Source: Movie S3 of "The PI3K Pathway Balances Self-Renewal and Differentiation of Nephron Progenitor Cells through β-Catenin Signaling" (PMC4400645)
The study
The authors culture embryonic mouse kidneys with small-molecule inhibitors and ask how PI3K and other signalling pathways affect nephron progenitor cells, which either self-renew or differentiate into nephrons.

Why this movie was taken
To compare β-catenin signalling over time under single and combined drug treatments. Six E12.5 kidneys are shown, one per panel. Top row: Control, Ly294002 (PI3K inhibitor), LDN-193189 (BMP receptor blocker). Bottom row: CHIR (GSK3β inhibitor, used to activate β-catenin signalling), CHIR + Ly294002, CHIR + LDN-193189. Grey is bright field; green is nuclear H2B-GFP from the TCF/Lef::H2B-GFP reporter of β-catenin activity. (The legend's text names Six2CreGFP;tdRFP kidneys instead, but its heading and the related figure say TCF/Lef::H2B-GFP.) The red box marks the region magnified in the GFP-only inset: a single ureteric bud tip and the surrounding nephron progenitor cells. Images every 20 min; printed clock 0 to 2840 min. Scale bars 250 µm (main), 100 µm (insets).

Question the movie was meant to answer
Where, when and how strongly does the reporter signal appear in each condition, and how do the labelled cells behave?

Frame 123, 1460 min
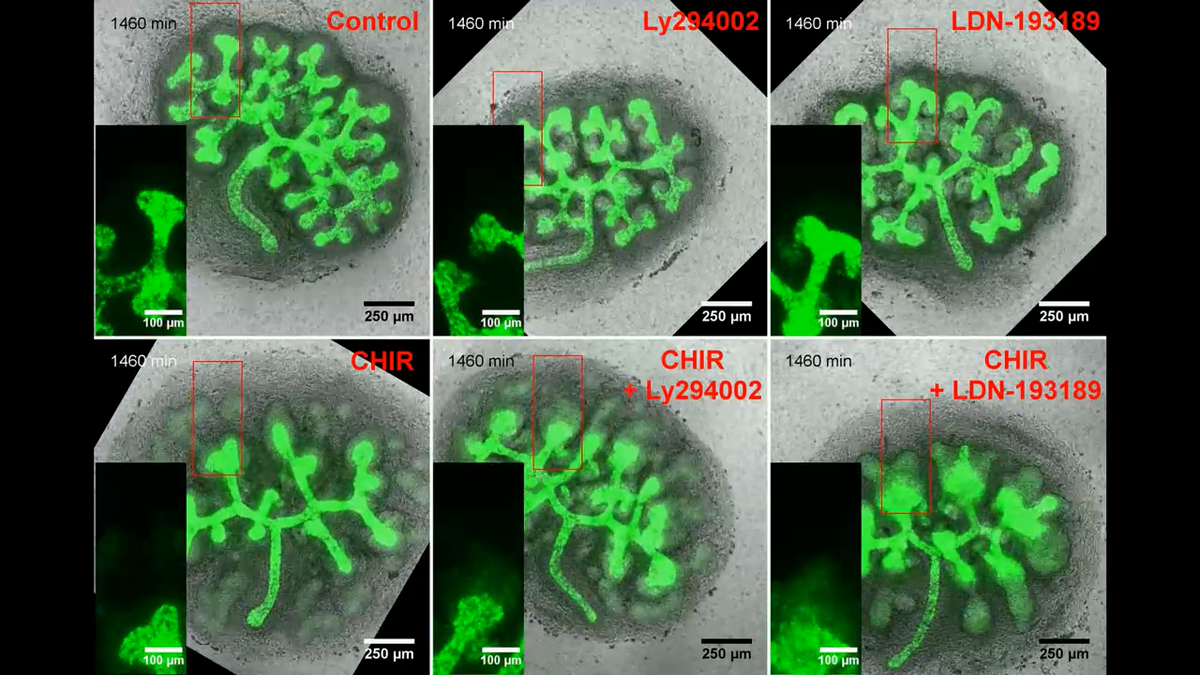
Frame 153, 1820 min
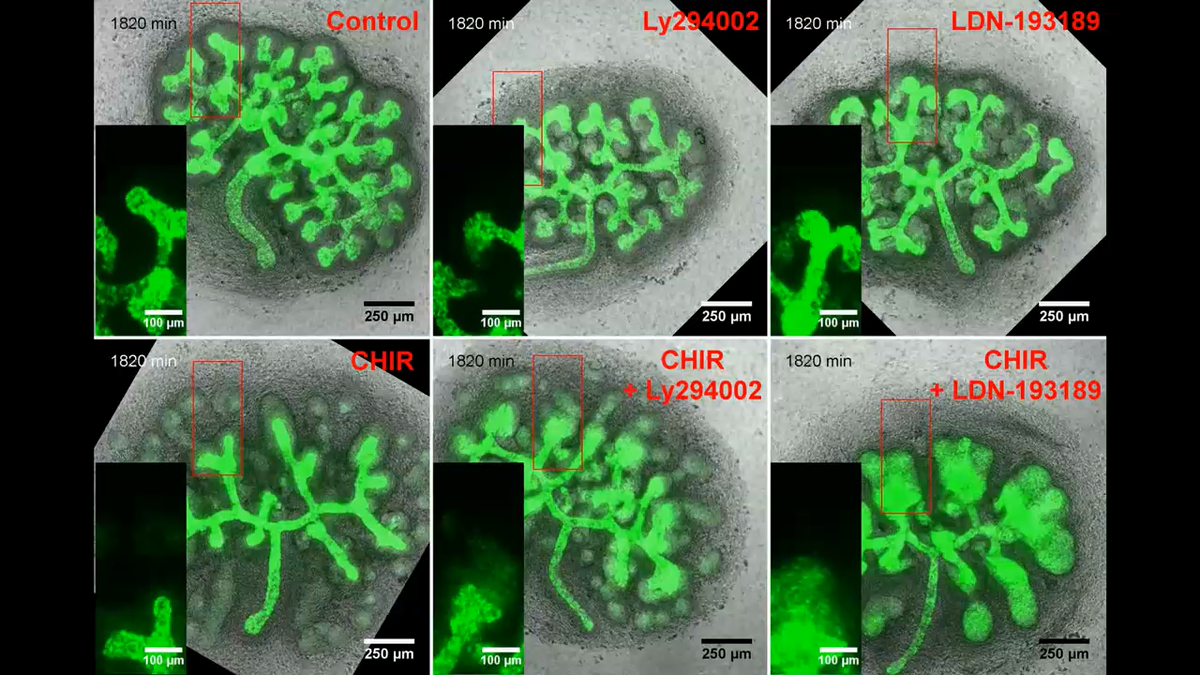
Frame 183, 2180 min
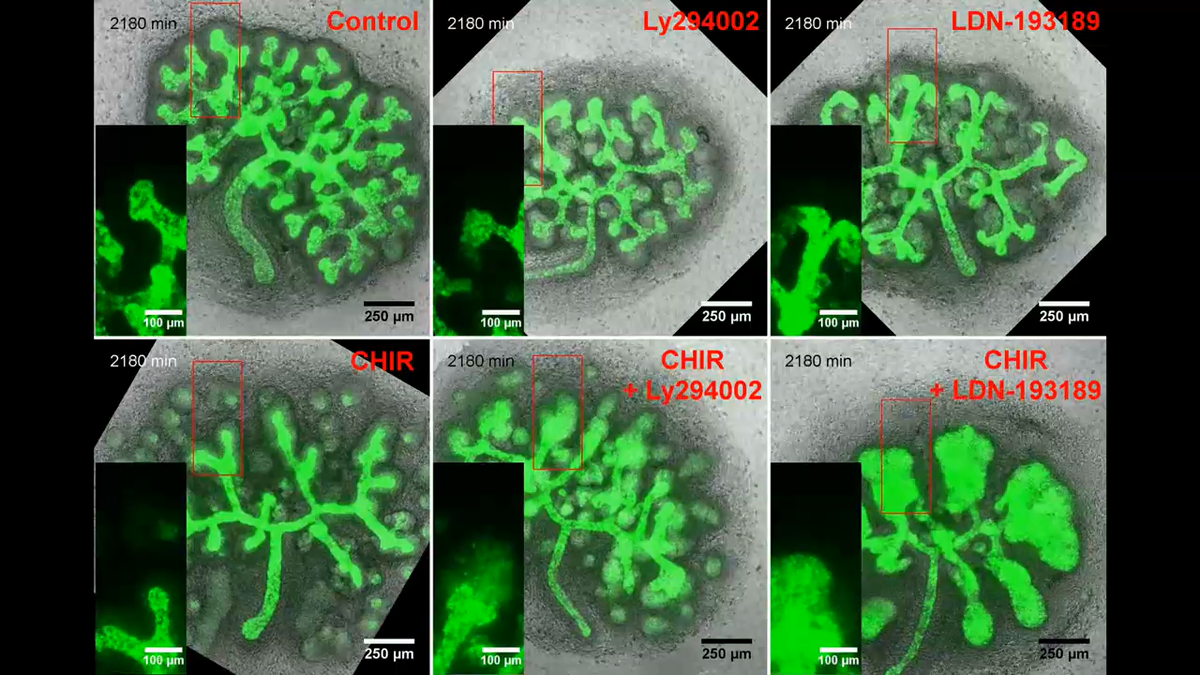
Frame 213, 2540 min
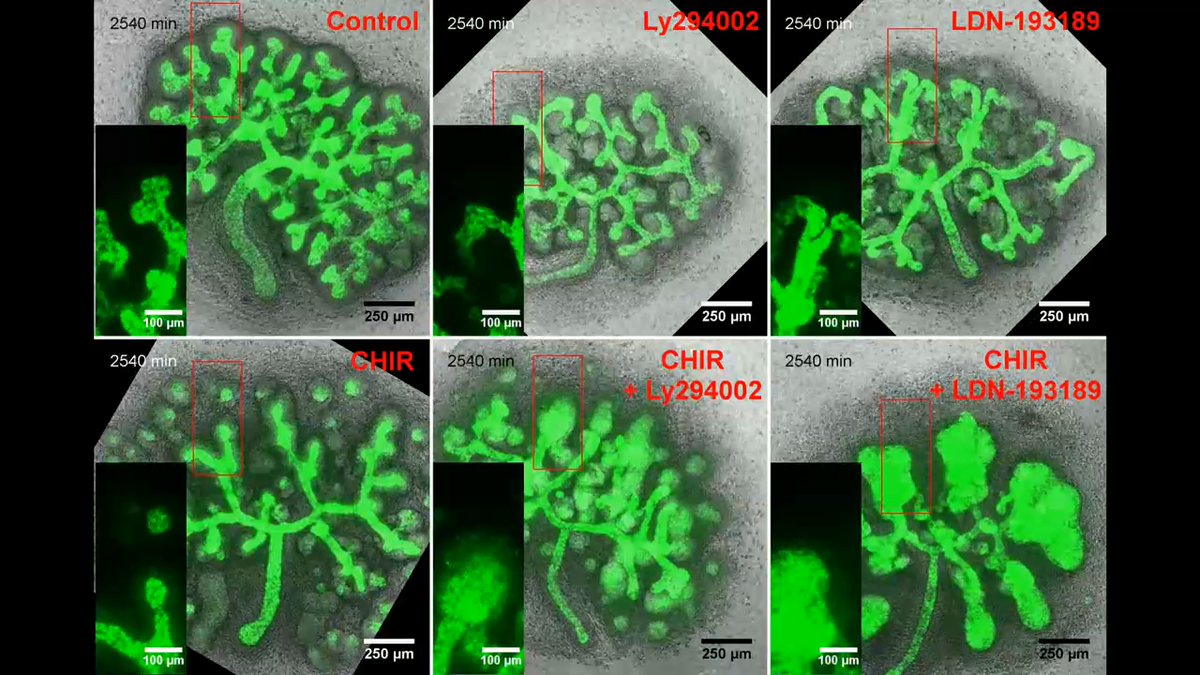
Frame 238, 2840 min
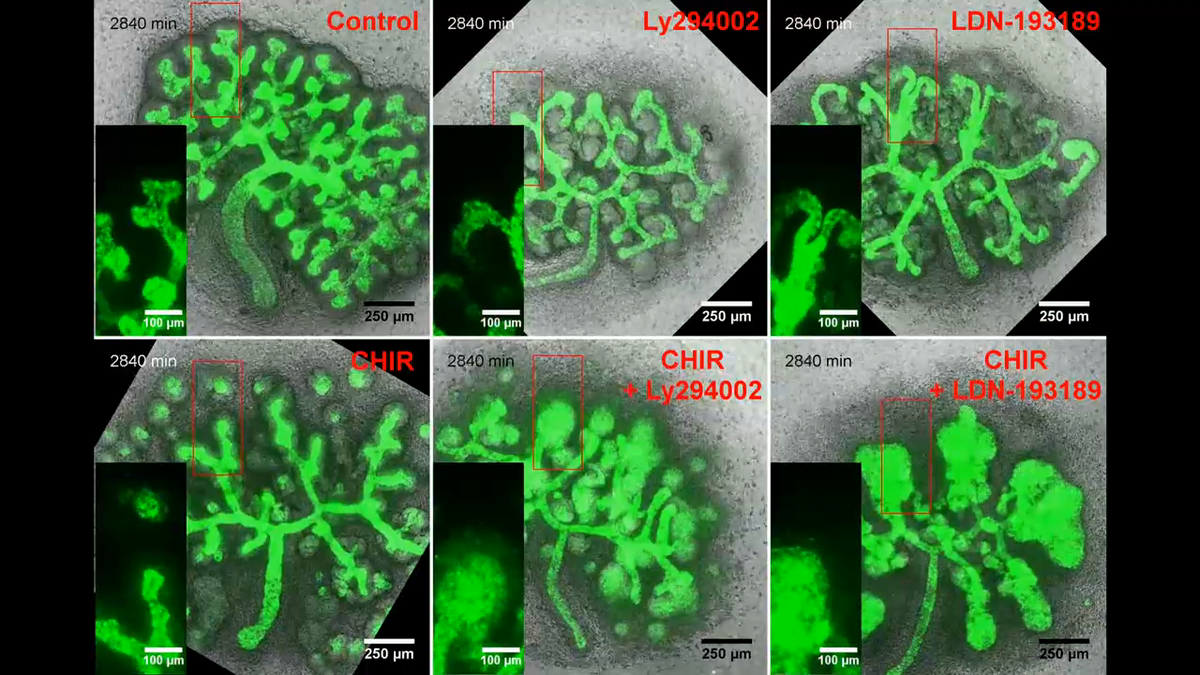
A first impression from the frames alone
An unlabelled cap-like layer persists around CHIR tips while more distant aggregates switch on. Frames: several CHIR tips, notably the long branch beside the box, are wrapped in an outlined rim of tissue that stays largely dark while bodies farther away light up. Late, from about 2580 min, a small labelled body stands out at the flank of that rim. Under CHIR + LDN-193189 or CHIR + Ly294002 the pattern is reversed, with signal concentrated around the tip. Inference: the rim may be progenitors protected from TCF/Lef output by bud-proximal BMP, FGF or PI3K signals, so that distance from the bud permits the response. Labelled bodies could be leaving the cap.

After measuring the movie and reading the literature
Dim tissue cap stays around CHIR-treated kidney tips
In one mouse kidney cultured with a drug that activates β-catenin, a dim cap of tissue stays around at least three branch tips while separate clumps farther out become bright, a pattern the paper already outlines at one tip in a figure and whose cause this movie cannot show.

What is missing comes first. The movie has one CHIR-only kidney and no marker for the tissue around its tips; the other two movies contain no CHIR. Distance from the tips was not measured, only distance from any bud tissue. Cause and cell identity are therefore untested here.

Seen: a crisp oval rim surrounds the long branch beside the box from about frame 113, with similar layers at two tips on the right: three tips, one kidney.

It is probably dimly labelled rather than unlabelled. At about 25 µm ahead of the tip its green is 71-76 at frames 183-238, against 23-33 beside the CHIR ureter trunk, which has no cap. Beside the Control trunk, however, glare is 47-66, and at frames 123-153 the CHIR trunk reaches 49. Glare thus remains a serious rival for the green, not for the outline.

The boxed aggregate rises from 31-33 to 144 and passes the raw rim value at about frames 188-198; the true crossing may be earlier. Across 22, 33 and 36 detected bodies, brightness does not increase with distance from bud tissue (Spearman -0.53, -0.50, -0.16). But some detections are bud pieces, near bodies receive glare, and the farthest group brightens most with time (46, 84, 105). The distance idea is unsupported, not refuted.

The flank body is real as one event. A furrow cuts a lobe from the rim by frame 203 and a green spot follows at about 213-222. Its brightness clearly exceeds the mirrored side only at frame 238 (104 against 69).

The paper's stains speak against local shielding: at 24 h in this CHIR dose LEF1 is strong in cap cells touching the bud, in a region where SIX2+ cells line the tip, and bud-free mesenchyme also forms scattered foci. LDN or Ly added to CHIR brightens the cap, so BMP and PI3K may limit the response generally, as the authors argue. CHIR+Ly also leaves labelled detached bodies, so only CHIR+LDN is a clear reversal.

I favour a residual progenitor cap shedding clusters that become ectopic nephrons, at about 60%. The text reports migration from CHIR tips, and Fig. 4B outlines both the dim cap and the bright detached body. A related study from the group traces CHIR's peripheral ectopic nephrons to Six2+ progenitors. What is left is one lobe that seems to separate before it brightens.

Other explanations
1. Bud-proximal BMP/FGF/PI3K signals shield the rim from TCF/Lef output (first reader): about 15%. For: LDN or Ly added to CHIR brightens the tip cap (Fig. 4B); the farthest bodies gain most brightness with time, median 46 to 84 to 105. Against: LEF1 is strong next to the bud at 24 h; no positive correlation with distance to bud tissue, though that test is contaminated; foci arise without bud. Whole-organ inhibitors do not test a local signal. Not excluded. A general, non-local limit by BMP/PI3K is the authors' own claim.
2. The rim is stroma: about 10%. For: the paper says CHIR progenitors leave the tips. Against: a labelled lobe emerges from it (1 event); SIX2+ layer at 24 h. No late marker.
3. The rim's green is glare, so the rim really is unlabelled: about 15-20% for the green, under 5% for the bright-field outline. For: clipped bud; Control trunk glare 47-66 against rim 71-76. Against: CHIR trunk glare 23-33 at the same frames; the paper's heat map outlines the cap as signal.
4. Stable H2B-GFP and 3-D packing make aggregates look brighter: may contribute to any of these; not testable here.

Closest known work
PMC4400645 (source, opened): nearest. Same movie; migration from tips, Fig. 4B outlining both zones. Left over: the dim cap is not discussed, and a lobe leaving it is not described.
PMC4337611 (passages opened; figures and videos not seen; same reporter and drug): CHIR induces ectopic nephrons at the kidney periphery, separated by a dashed line ('ectopic nephron zone') from tree-bound ones; Six2 fate mapping shows both derive from Six2+ progenitors. Accounts for the detached bodies; the passages read do not describe a retained dim cap, but its Video 3 might show it.
PMC11463967 (passages): high CHIR aggregates cultured progenitors with Jag1 up and Six2 lower; low CHIR leaves them dispersed. No bud.
PMC7924951 (passages): low CHIR maintains, high CHIR commits. No spatial data.
PMC6281319 (passages): Wnt11 loss makes progenitors detach and disperse, with faster differentiation. Genetic, not CHIR.
PMC4686668, PMC5018081 (search abstracts only): background.

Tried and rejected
Distance to bud tissue as controlling variable: not supported, but not excluded, because detections include some bud pieces, near bodies receive glare, and distance to tips was not measured. Rim outline as optical edge: judged unlikely. Rim green as glare: favours real signal against the CHIR trunk, weak against the Control trunk. Earlier claim that the aggregate began dimmer than the rim: weakened, as the rim value was not glare-corrected. Discarded: CHIR+LDN inset profiles and Control inset frame 153 (mask swallowed cap or failed); Control trunk at frames 123 and 153 (no usable rows). Origin of the first aggregates was not tracked: tissue too thick before about 1100 min. No CHIR condition in the other movies.

